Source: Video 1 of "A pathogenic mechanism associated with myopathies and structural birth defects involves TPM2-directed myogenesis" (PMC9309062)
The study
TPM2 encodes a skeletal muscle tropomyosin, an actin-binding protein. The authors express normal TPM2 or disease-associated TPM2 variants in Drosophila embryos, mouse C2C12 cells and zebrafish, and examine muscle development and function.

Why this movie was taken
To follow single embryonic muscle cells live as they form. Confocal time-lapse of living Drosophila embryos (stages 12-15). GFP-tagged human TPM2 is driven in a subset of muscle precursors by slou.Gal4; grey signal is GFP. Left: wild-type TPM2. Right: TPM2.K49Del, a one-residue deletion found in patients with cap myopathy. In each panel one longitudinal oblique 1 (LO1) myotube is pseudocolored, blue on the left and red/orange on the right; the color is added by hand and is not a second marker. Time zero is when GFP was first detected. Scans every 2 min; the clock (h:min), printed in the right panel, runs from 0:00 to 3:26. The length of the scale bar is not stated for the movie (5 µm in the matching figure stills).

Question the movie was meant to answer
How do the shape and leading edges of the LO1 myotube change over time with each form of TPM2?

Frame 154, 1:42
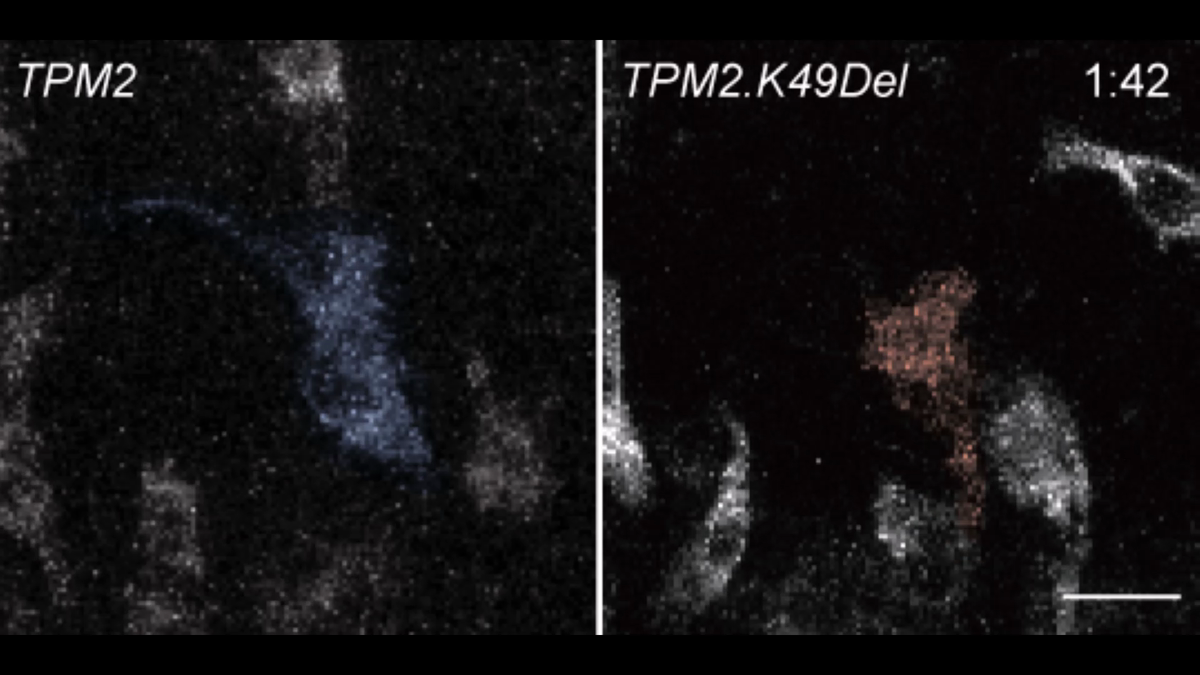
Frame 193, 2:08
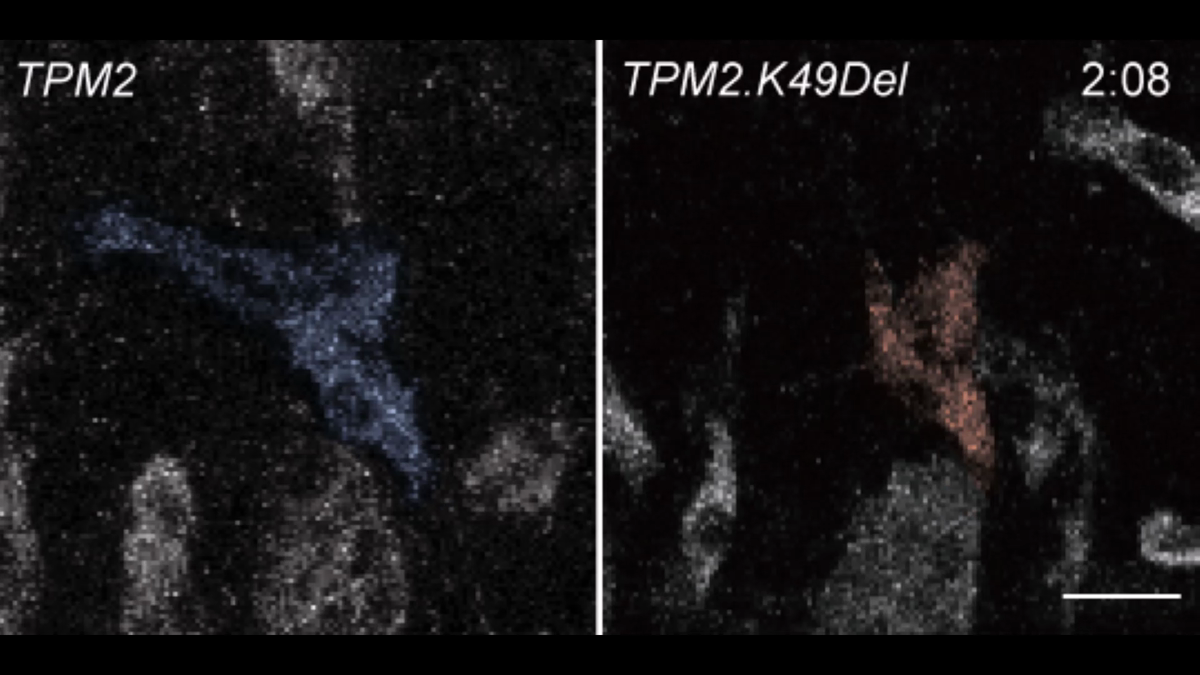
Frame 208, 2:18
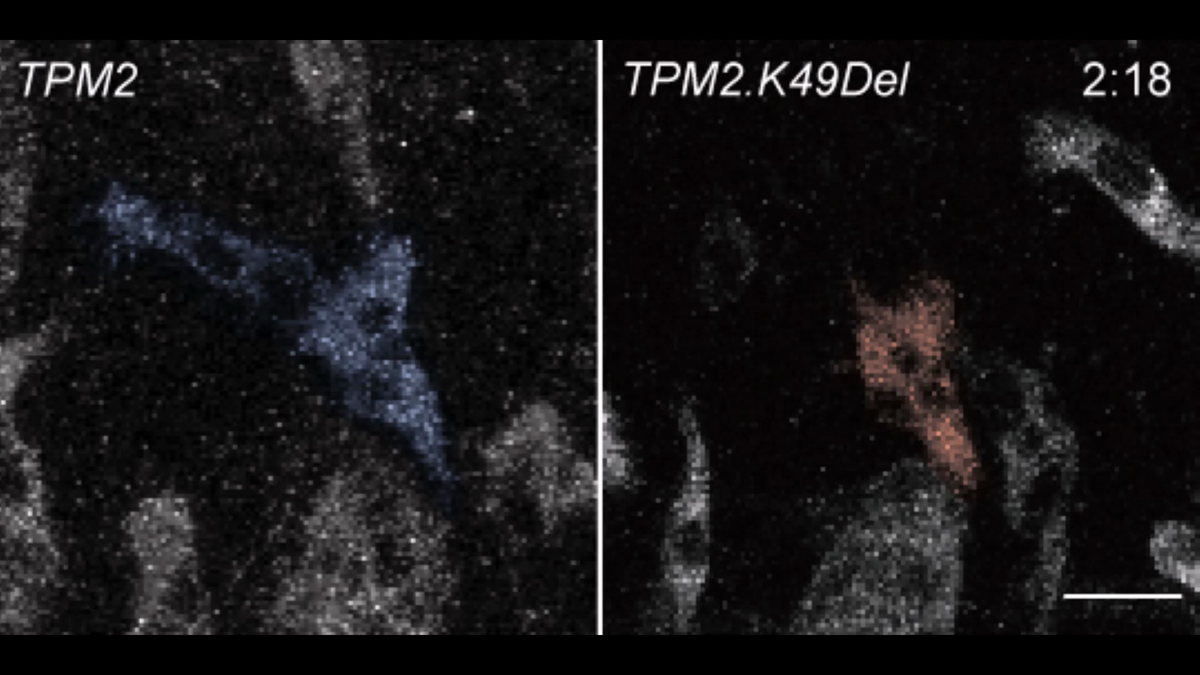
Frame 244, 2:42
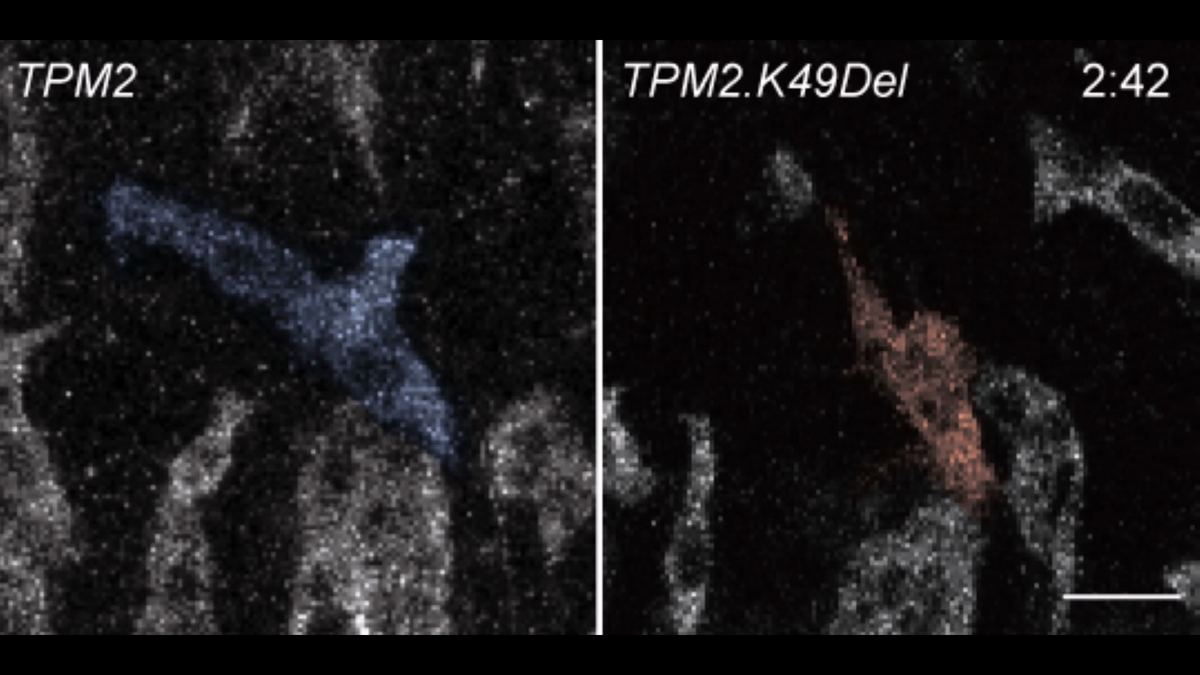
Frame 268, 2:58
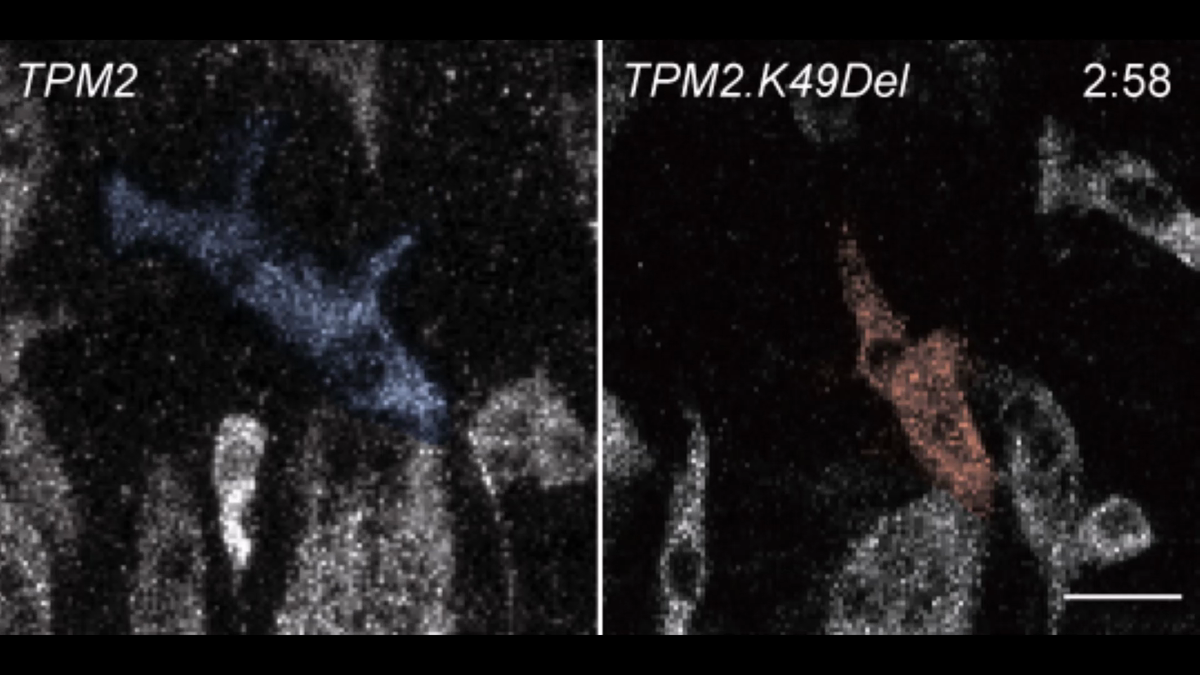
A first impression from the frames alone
A neighbour's thin straight process points at LO1's old shoulder while that corner persists. Frames show a separate labelled cell sending a straight, faint process toward LO1's abandoned shoulder. It is hinted at by about 1:40, clear from 1:44 to 2:38, and shortened or faded by 2:42. The shoulder stays a broad corner during this period, then thins to a spur around 2:50-2:58. The notes follow the shoulder but not this process. Inference: the two cells may touch or share an attachment target, so the side branch could be held by contact and not simply be a leftover of the turn. Projection overlap is the main alternative, because a small gap often remains visible.

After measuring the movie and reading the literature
Neighbouring muscle's tip passes close to LO1's shoulder
In three of four fly muscle recordings, a labelled cell above LO1, probably the muscle DT1, sends a thin tip towards the blunt corner on LO1 and then draws back; whether the two cells touch cannot be told, and in the main recording the corner exists before the tip arrives and is still there about 45 minutes after it leaves.

First, what cannot be settled. The movie is a flat image of one marker. Contact between the two cells needs the z-stacks, and a holding force needs ablation. Neither can be tested here.

What is seen. As LO1 turns, it leaves a broad upper corner. A labelled cell above it sends down a thin, straight process. This is real: about 11-48 SD above background from 1:18 to 2:36. In projection it is joined to LO1 by a dim bridge from 1:44 to 2:36, and separated by 2:52. The process then shortens to a wedge; it does not vanish.

The same event appears in 3 of 4 panels of Videos 1 and 2, and in 3 of 3 where a dorsal neighbour is clearly in view: two wild type, one K49Del. Video 3 could not be scored. It is therefore not peculiar to this one cell.

The simplest identity is DT1, the only slou.Gal4-labelled muscle dorsal to LO1. Its lower end finally lies at the segment border beside the next LO1 (Fig. 2B). The process would then be DT1's leading edge on its way there. That is inferred, with no marker.

Does it hold the shoulder out? The evidence is mixed and leans against. A corner is present before close approach in 2 of 3 panels; the third cannot be ordered. In the main movie the corner keeps over 90% of its height to 3:22, about 45 min after the gap begins to open. The process meets the flank of the corner, not its tip. The joint move to the right at 2:02-2:18 is shared by 5 of 7 regions, so it is not evidence of pulling.

In favour of holding: in 2 of 2 wild-type recordings the corner shrinks after the process fades. In Video 1 its top area drops by about 40% between 2:52 and 3:02; in Video 2 its height falls from about 135 to 95-99 px by 3:00. Normal straightening of LO1 would give the same order. I put holding at about 0.2 and an independent remnant at about 0.6.

The paper's text, Figs 2 and 3 and the movie captions do not describe the process or the wild-type shoulder. Exploratory tips before attachment, and neighbours masking tips in projections, are known in other muscles. What is left as new is the timing of this DT1-like approach to LO1. It is a modest finding; depth data at 1:44-2:36 would decide the contact, and ablating the process would decide the cause.

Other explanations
(a) Contact with the process holds the shoulder out: about 0.2. For, 2 of 2 wild-type recordings: Video 1 top area drops (2:52-3:02) after the gap opens (2:36-2:52); Video 2 protrusion falls from 134-139 at 1:48-2:12 to 117-121 at 2:24-2:36 and 95-99 at 3:00-3:12, as the process fades from 26 to 20. Against: corner precedes close approach in 2 of 3; Video 1 keeps over 90% of its height to 3:22; the process meets the flank; the joint shift is regional; scan-to-scan steps do not correlate (rho 0.14, p 0.46, about 29 noisy steps, so weak).

(b) LO1's corner and the process answer the same nearby cue or tendon cell: about 0.15. For: DT1 and LO1 attach close together. Against: that shared site is DT1 with the next LO1; no tendon marker.

(c) Noise, bleed-through or hand-colouring: below 0.03. Raw grey signal far above background in three panels.

Left open inside every option except (c): true contact or mere overlap in projection. The dip before LO1 favours overlap; the strong bridge in Video 2 K49Del favours contact (1 of 3). Close to even.

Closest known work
Nearest: PMC9309062 (source; text passages and Figs 2, 3 and 4 opened): same recordings, and Fig. 2B gives the end state, DT1 and the next LO1 at neighbouring sites. New here: the transient approach, its timing, and its repetition in 3 panels.
PMC11417883 (myotube guidance review; passages opened): LO1 edges navigate to tendon T4; edges without Heartless wander between sites, and arbitrary contact is said not to be enough to hold an edge. Same cell; about tendon contact, not a neighbouring muscle.
PMC6127725 (filopodia of LT muscles; passages opened): exploratory tips before attachment, and neighbours masking tips in z projections. Same kind of behaviour and same caveat; different muscle.
PMC8762229 (VL1; passages opened): wild-type muscle projects to its future site. Different muscle.
PMC7862658 (testis myotubes; abstract only): contact shapes migration; different tissue.

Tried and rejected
Results that went against my reading: (1) shoulders shrink after the process fades in both wild-type recordings; (2) order could not be read in Video 2 wild type; (3) process and shoulder x correlate in level (rho 0.82), but so do process and trunk (0.77), and process-trunk steps approach significance (0.35, p 0.06); (4) summed scan-to-scan drift in a check gave about 0 px for the lower field, seeming to deny a regional shift. Direct comparison of 2:00 and 2:16 gave 16.5 px, with a planted shift recovered, so I reject the summed value; 2 of 7 regions still moved 5 px or less.
Withdrawn: fixed-row shoulder widths as a measure of thinning. The y270 row gives 26 at 1:18, 32-34 at 3:00-3:06 and again 47-58 at 3:12-3:18; the y245 row gives 0-9 at 2:06-2:12 because the corner moves. Replaced by protrusion height, which depends on the hand-coloured mask and is unreliable for K49Del, where the chord jumps.
Other failed measures: tip threshold; path test in Video 2 wild type (background window held another cell).
Seven literature searches (28 found no report of a DT1-LO1 transient; six in all, correcting 'seven').

